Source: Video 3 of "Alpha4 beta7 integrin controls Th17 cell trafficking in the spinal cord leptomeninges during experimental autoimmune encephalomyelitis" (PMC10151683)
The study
The authors image myelin-specific Th1 and Th17 cells in the spinal cord leptomeninges of living, anaesthetised mice with experimental autoimmune encephalomyelitis (EAE, a model of multiple sclerosis), and test what integrins do in their adhesion and movement.

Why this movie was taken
It tests α4 integrins in Th17 cells in the subarachnoid space. Th17 cells made in vitro from 2D2 T cell receptor transgenic mice were labelled with CMAC (blue) and injected intravenously into MOG35-55-immunized C57BL/6 mice at disease onset; two-photon imaging followed 48 h later, at disease peak. FITC-dextran in the blood shows vessels (green). Left panel: before treatment (CTRL). Right panel: after 30 min of blocking anti-α4 antibody applied to the exposed spinal cord. Lines are cell tracks coloured by speed (bar 0 to 0.2 µm/s, violet to red). Methods give 70 µm stacks (2.5 µm z step) every 35-40 s; no clock is printed. Scale bars 50 µm.

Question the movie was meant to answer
Does blocking α4 integrins alter the movement of Th17 cells in the spinal subarachnoid space, and if so, how?

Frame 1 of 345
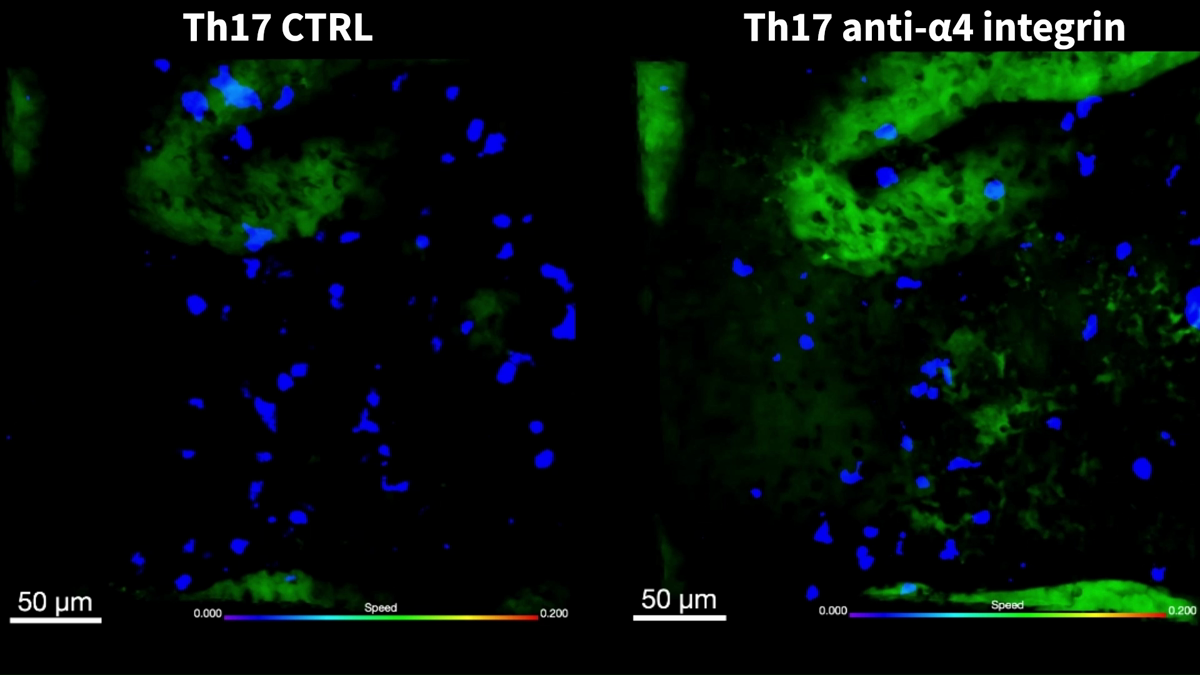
At disease peak, myelin-specific Th17 cells populate the inflamed spinal leptomeninges. Most CMAC-labelled cells lie outside the FITC-dextran-filled vessels, so they have probably already crossed the vessel wall into the subarachnoid space; the few overlapping a vessel could be inside it, on its wall, or above or below it in the projected stack.

In other work, T cells here scan the outer vessel surface, the pia and collagen fibres, contact meningeal phagocytes that present myelin peptide, and adhere through α4β1 (VLA-4) and LFA-1 [PMC5116921]. The α4 chain pairs with β1 or β7, and both pairs bind VCAM-1 [PMC3166318], so anti-α4 antibody should block both. It could remove traction for crawling or an anchor that holds cells in place. Applied to the exposed cord, it should reach cells that have already left the blood, so the test concerns movement within the tissue as well as attachment to vessels.

Both conditions begin with scattered cells, some rounded and others elongated or irregular as crawling T cells often are, but no tracks have formed, so speed cannot yet be judged. The vessel layout matches, suggesting the same site before and after treatment. After treatment, dextran also lies outside the vessels as haze and branched patches, probably plasma leakage through an inflamed barrier with uptake by phagocytes. Longer circulation or imaging could explain this as well as α4 blockade.

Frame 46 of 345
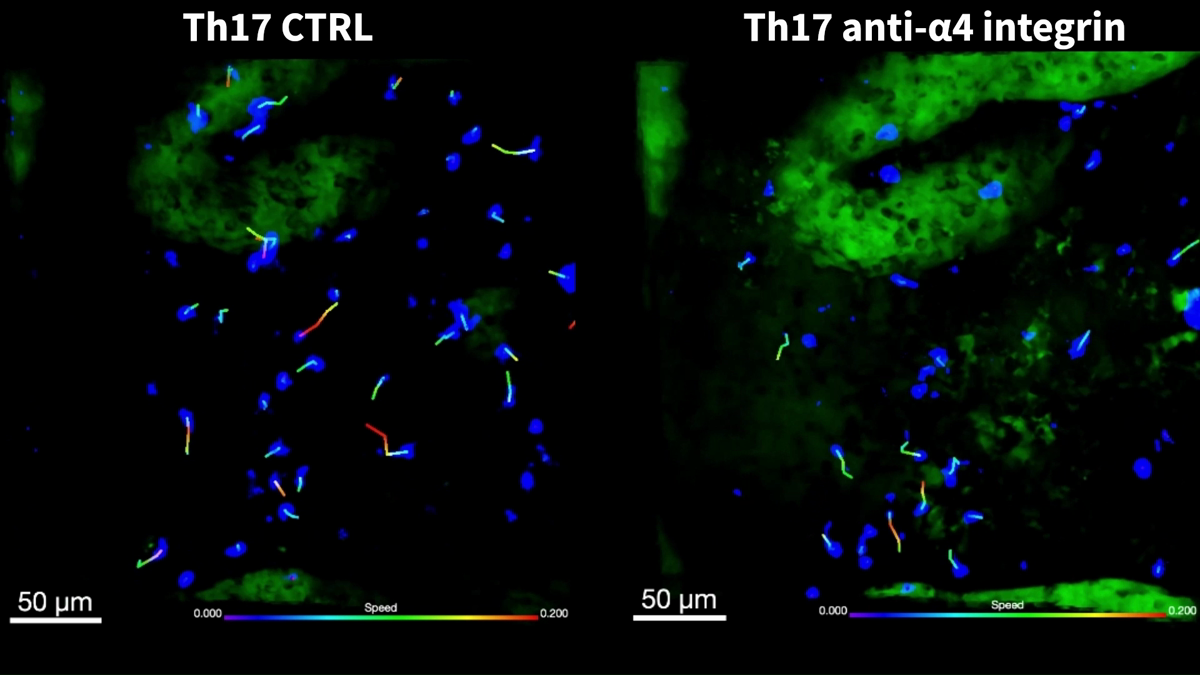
In both conditions, some Th17 cells are crawling and others stay put. Only about three imaging intervals, roughly two minutes, have passed, so the tracks are short. In the control, two touching cells outside the vessel separate: one barely shifts while the other runs more than 20 µm along a nearly straight path, near the top of the speed scale. Another fast cell turns sharply. Neighbours head in different directions, which fits actin-driven crawling better than passive carriage by CSF or tissue drift. The near-stationary cells may be adherent or engaged with antigen-presenting cells, which are not labelled here.

With α4 blocked, cells away from the large vessel still crawl, a few reaching high speeds, so α4 is not strictly required for movement. Several rounded cells at the vessel loop hold position, so something other than available α4 probably retains them, unless blockade is incomplete. Fewer cells have tracks after treatment, but fewer are visible too, so a change in speed cannot yet be judged.

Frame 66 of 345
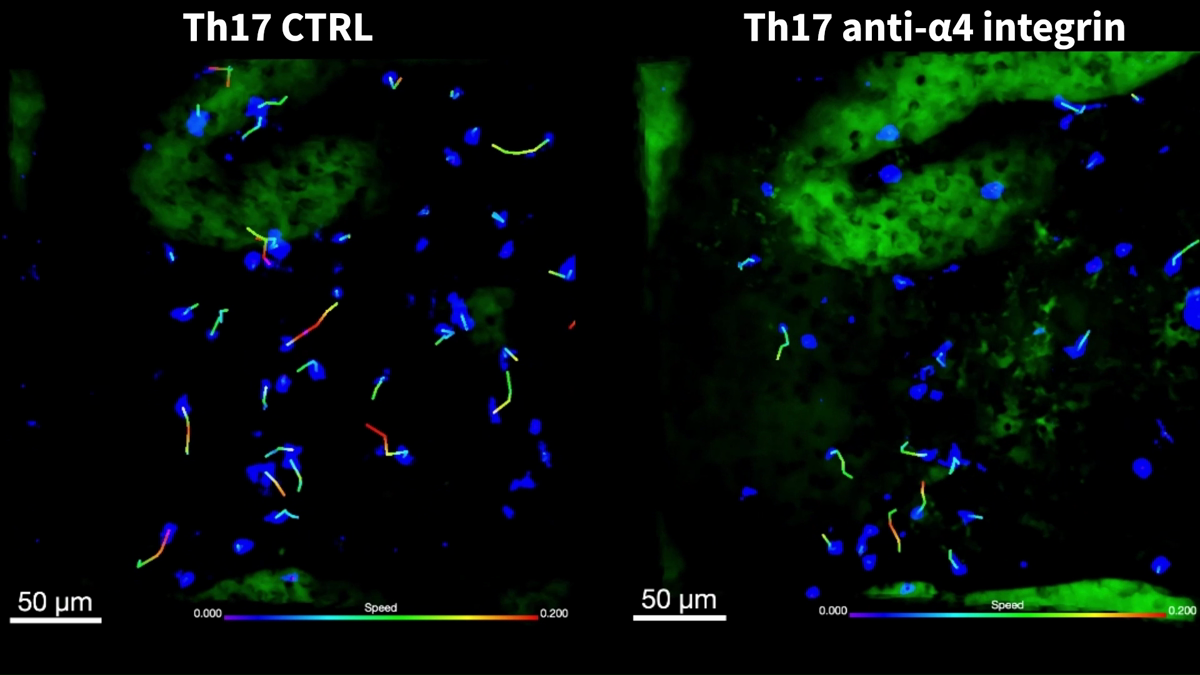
Th17 cells in the control keep crawling in a stop-and-go way. Only one more imaging interval, about 35-40 s, has passed, yet neighbours have done different things: the straight runner advances roughly 8 µm further along its line, a previously hesitant cell beside it makes a longer step, and the cell that turned sharply has slowed well below its earlier peak. In the lower group, two cells approaching from different directions now touch or overlap. That could be a chance crossing, or convergence on a shared antigen-presenting cell or chemokine source, which this movie does not label.

With α4 blocked, many tracked cells add only short steps, and the rounded cells at the vessel loop still hold position. A few cells elsewhere, including near the upper vessel, still change position. This fits either weaker crawling traction or ordinary pausing, and one interval cannot separate these. Integrins such as LFA-1, or integrin-independent contacts, could be holding the stationary cells.

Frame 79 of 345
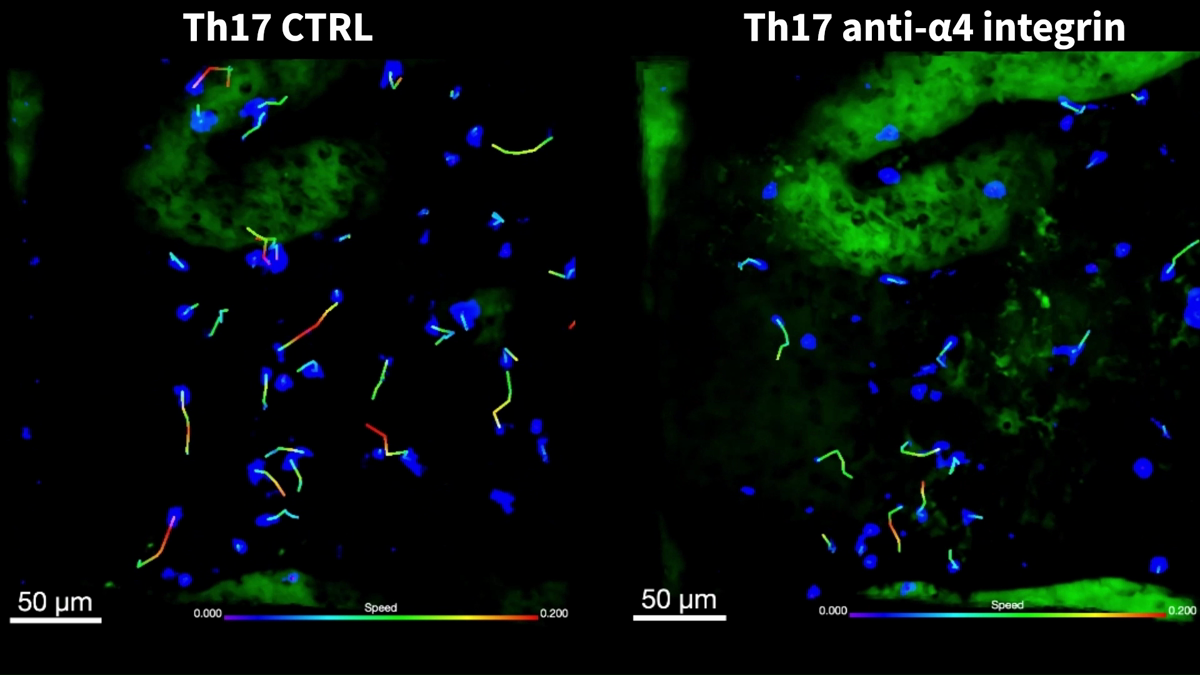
Control Th17 cells keep alternating between runs and slower phases over about one more imaging interval. The straight runner advances only about 5 µm, less than in the previous step, and the once-hesitant cell beside it pauses again and dims. By contrast, a mid-tissue cell that had been still covers roughly 10 µm, and a cell over the upper vessel makes a fast, curved step. Changes this uncoordinated fit each cell making and breaking its own traction, rather than tissue drift. Other cells gather: those at the lower vessel margin and beside the small vessel form tighter clumps, and the pair in the lower group remains in contact. Shared antigen-presenting cells could hold them, but overlap in depth could look the same.

With α4 blocked, most steps are short. One cell below the main vessel moves roughly 5-10 µm, and another advances slightly, while the vessel-loop cells remain rounded and in place. Their persistence strengthens the case for α4-independent retention, or incomplete blockade. The contrast with control leans toward reduced motility, but the sample remains too small to settle it.

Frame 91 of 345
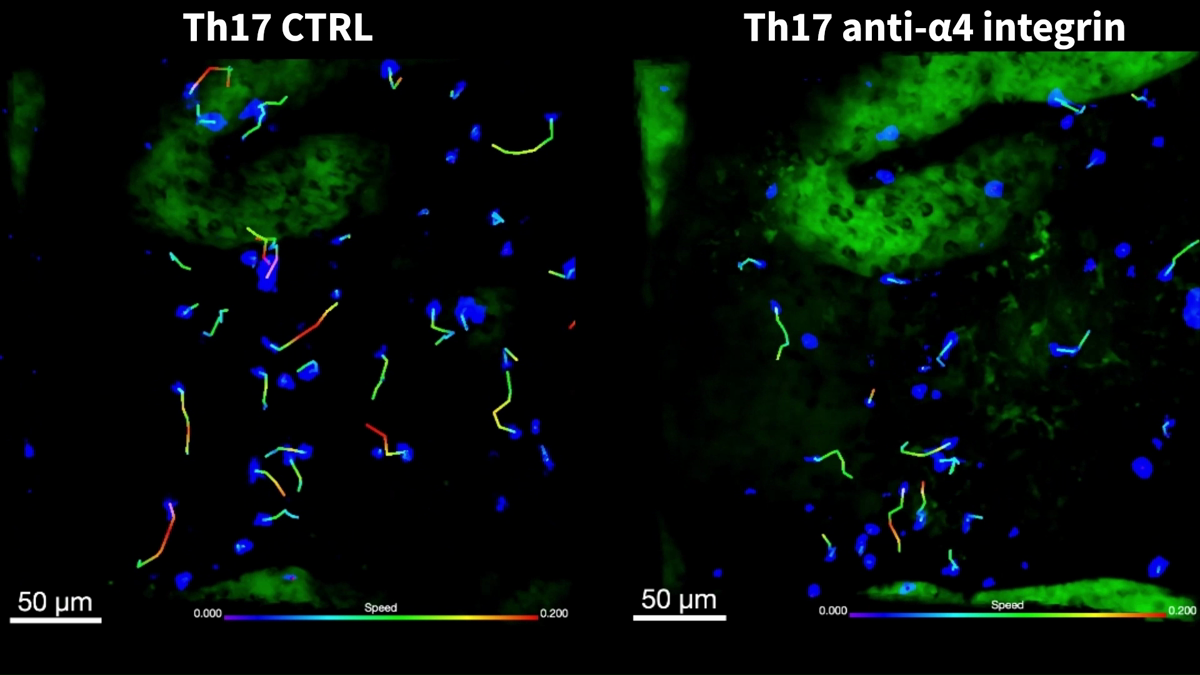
Several control Th17 cells are now slowing or turning while others speed up, so pausing looks like part of each cell's crawling cycle. The straight runner makes only a short, slow step with a bend, as if its front had reoriented. The earlier sharp turner barely advances and goes from elongated to compact, consistent with its leading edge retracting. The clump at the lower vessel margin loosens: one cell moves about 10 µm away from the vessel while its neighbour stays. That weakens the idea of a stable hold by a shared antigen-presenting cell there, and favours brief contact or overlap in depth.

With α4 blocked, crawling continues: a cell in the lower group advances roughly 10 µm, and a short, fast track appears above that group. Cells at the vessel loop remain rounded and fixed. Blockade therefore leaves the crawling machinery usable in some cells. Because controls also slow, short steps after treatment cannot by themselves be credited to lost α4 traction.

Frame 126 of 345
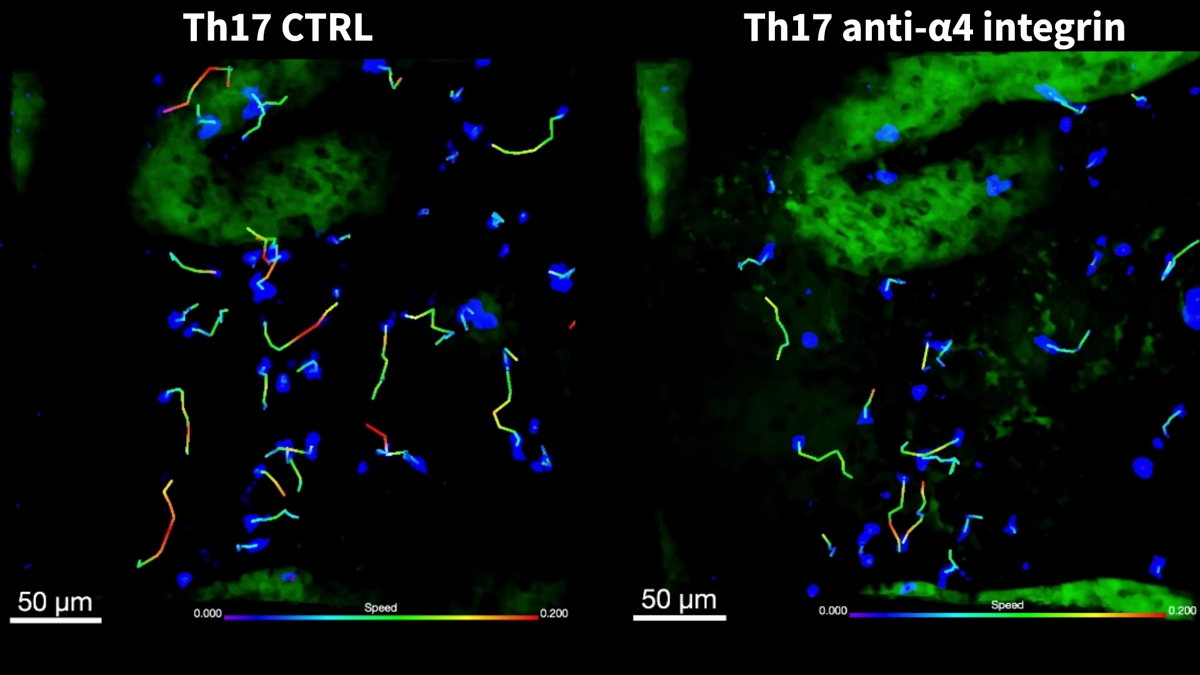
Control Th17 cells pass from slowing into renewed crawling, which supports the pause as a phase of the motility cycle. Over about two imaging intervals, the straight runner completes a near-reversal toward the vessel, and a cell in the middle of the tissue covers roughly 15 µm. Another moves about 20 µm and clears the upper vessel's outline. The runner and a fast cell near the lower vessel fade at their track ends, probably because they crawled out of the imaged depth, so tracks may underestimate the fastest cells' travel. The clump beside the small vessel stays put but changes shape, so its cells are anchored yet active.

With α4 blocked, three vessel-loop cells hold position, while a cell at the loop's outer edge goes from compact to thin. Most steps elsewhere remain short, but one cell in the lower group moves about 15 µm quickly. Some cells can therefore still generate traction, through residual α4 or an α4-independent route such as LFA-1, though fast runs look rarer than in control.

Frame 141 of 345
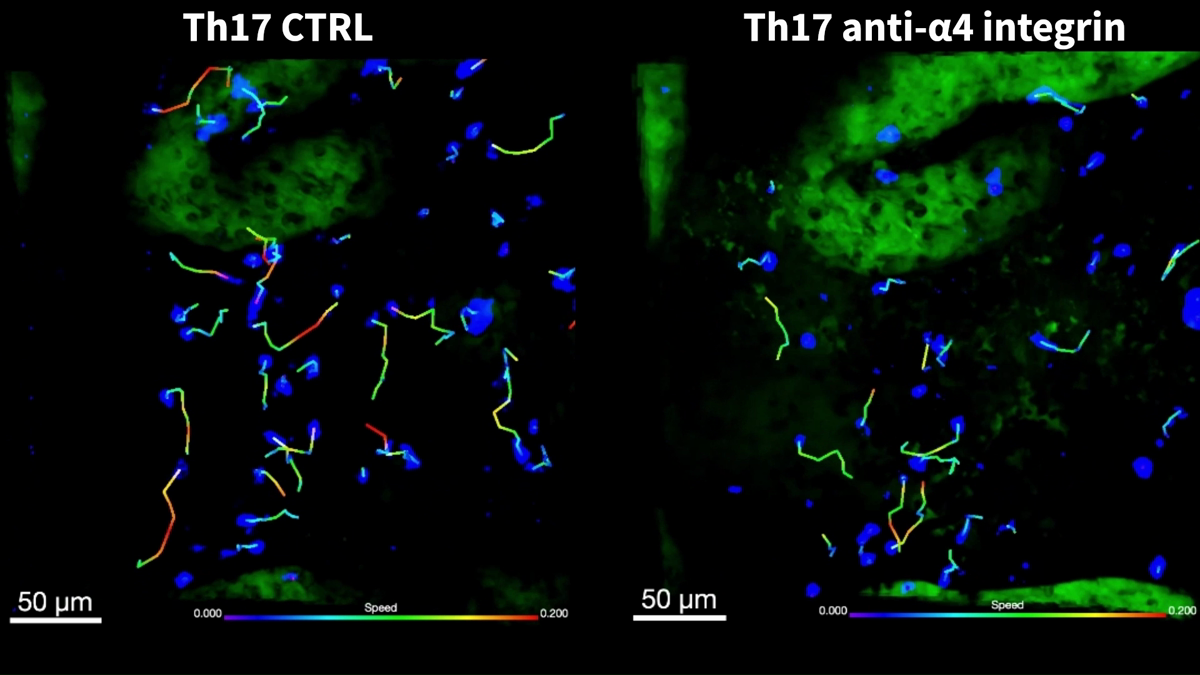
Control Th17 cells turn polarity into displacement within about one more imaging interval. A cell leaving the clump at the lower vessel margin appears drawn out to roughly 20 µm, probably as its front advances before its rear lets go. The returning runner's track now ends beside it, so part of that length could be a second, overlapping cell. A cell just outside the vessel stretches along its path and advances about 8-10 µm, and the mid-tissue cell makes a similar step. The fast cell near the lower vessel is visible again at its track end, so its earlier fading was temporary, not a lasting exit from the imaged depth.

With α4 blocked, the vessel-loop cells and several rounded cells in the tissue still hold position, while a lower-group cell advances several micrometres. Few cells make a long step in one interval in either condition, so the share that moves has to be judged over many intervals. The contrast increasingly suggests that α4 helps cells repeat or sustain steps, but these selected tracks cannot establish that.

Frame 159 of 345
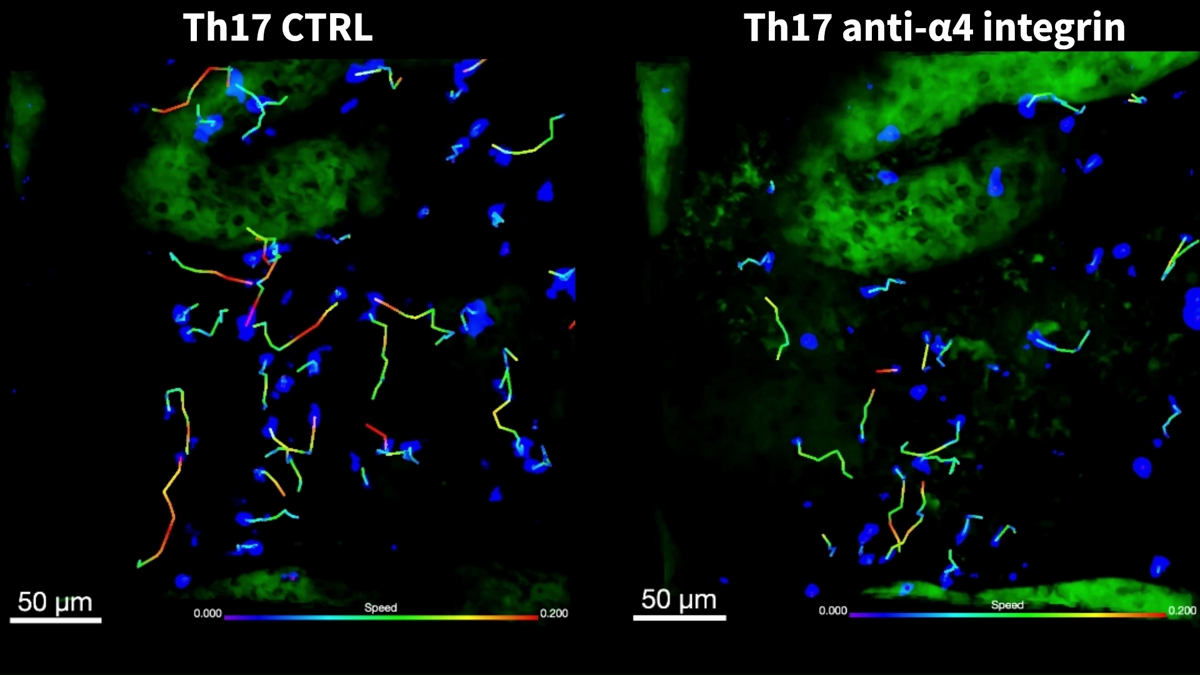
Control Th17 cells complete the crawling cycle over about one more imaging interval. The drawn-out cell leaving the lower vessel margin is now compact at its advancing end, its track roughly 10-15 µm longer, as expected when the rear releases and contraction pulls the body forward. The returning runner's track still ends beside this body, so overlap of two cells remains possible. The cell that had stretched just outside the vessel keeps up its pace and covers about 10 µm more toward that path. In mid-tissue, one cell moves about 10 µm and now touches or overlaps its neighbour; whether they share a target or merely cross is unclear. The small-vessel clump stays anchored.

With α4 blocked, a short, fast track appears above the lower group, another track starts within that group, and a cell just below the vessel loop takes a short step. The loop cells again hold position. Branched, dextran-marked structures become clearer beside the loop's outer edge: phagocytes taking up leaked plasma, or cells brought into view by a small change in depth. Th17 cells thus still reach high instantaneous speed; a deficit, if real, more likely lies in how many cells move and how often.

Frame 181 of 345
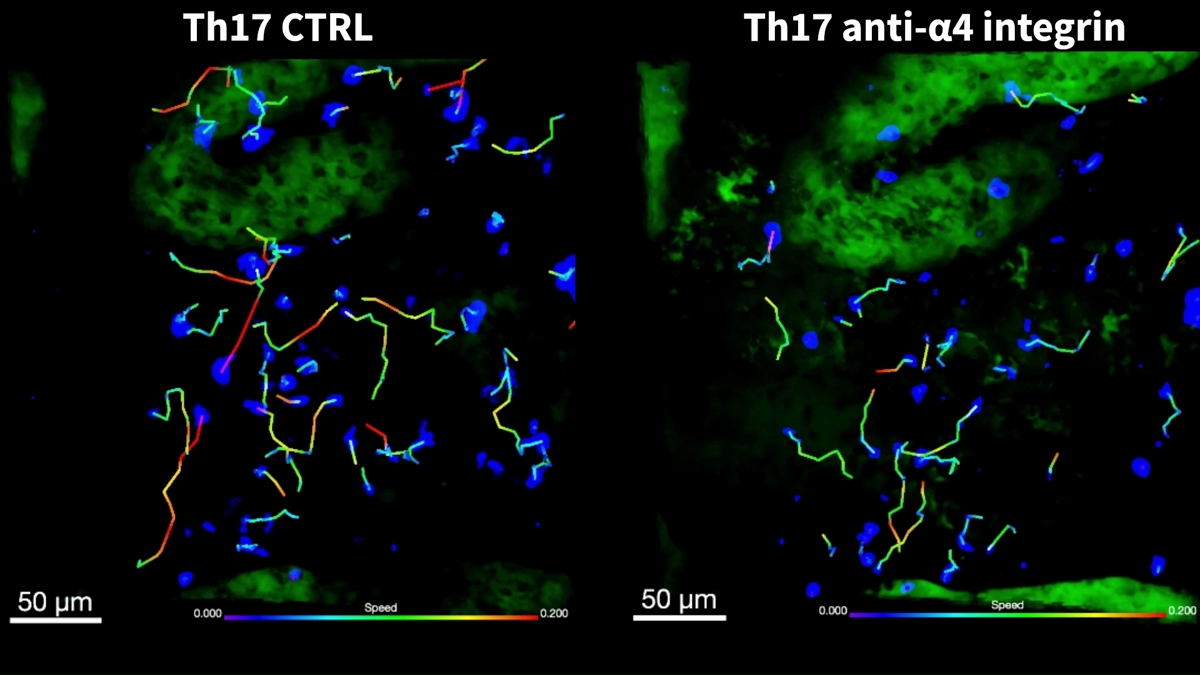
Control Th17 cells turn polarity into long, persistent runs over about two more imaging intervals. The cell that left the lower vessel margin travels another 25-30 µm in a nearly straight line, averaging above the top of the speed scale, elongated during the run and more compact at its end. The cell that was running in from beside the vessel turns off where this path began and joins the cell still held at the margin, so the clump gains one member as it loses another. The fast cell near the lower vessel also resumes a similar long step, and neighbours beside the upper vessel part in different directions, which fits self-driven crawling. The small-vessel clump narrows but stays anchored.

With α4 blocked, a cell at the vessel's outer edge moves about 15 µm, its last step fast, alongside the brightening dextran-marked patch. Others advance about 10 µm, while the loop cells stay put and one that had become drawn out rounds up again. High speed is thus still attainable without available α4, or with incomplete blockade, but successive fast steps remain more apparent in control.

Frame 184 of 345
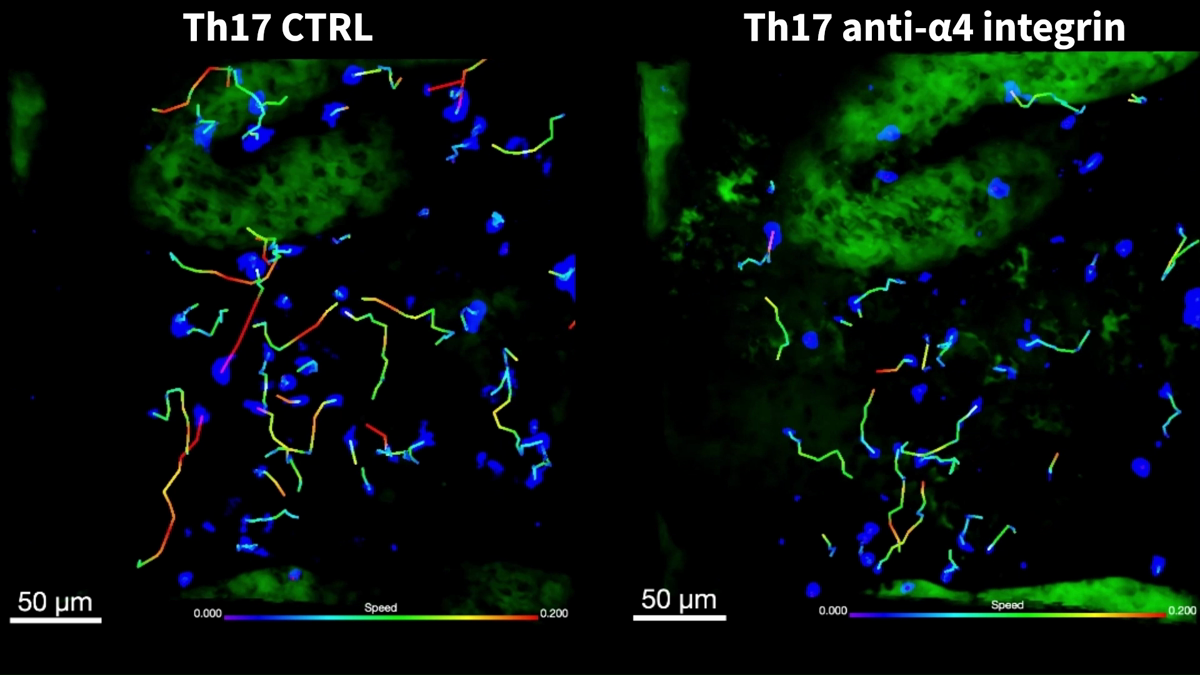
No Th17 cell visibly moves or changes shape in either condition. The cells and track ends coincide with those of the previous frame, so this is most likely the same imaging time point held on screen, not a shared pause in crawling.

The accumulated tracks do refine the comparison. With α4 blocked, several Th17 cells below the main vessel have linked successive steps into bent paths of tens of micrometres, mostly at intermediate speed with brief fast segments. These cells can still repeat traction cycles, probably through other integrins such as LFA-1, integrin-independent crawling or residual α4. In other work, blocking LFA-1 slowed Th17 cells in this space and arrested many of them [PMC6813462]. Control cells still show more of the long, near-maximal runs. The rounded vessel-loop cells remain without tracks, so retention there probably does not depend on α4 alone.

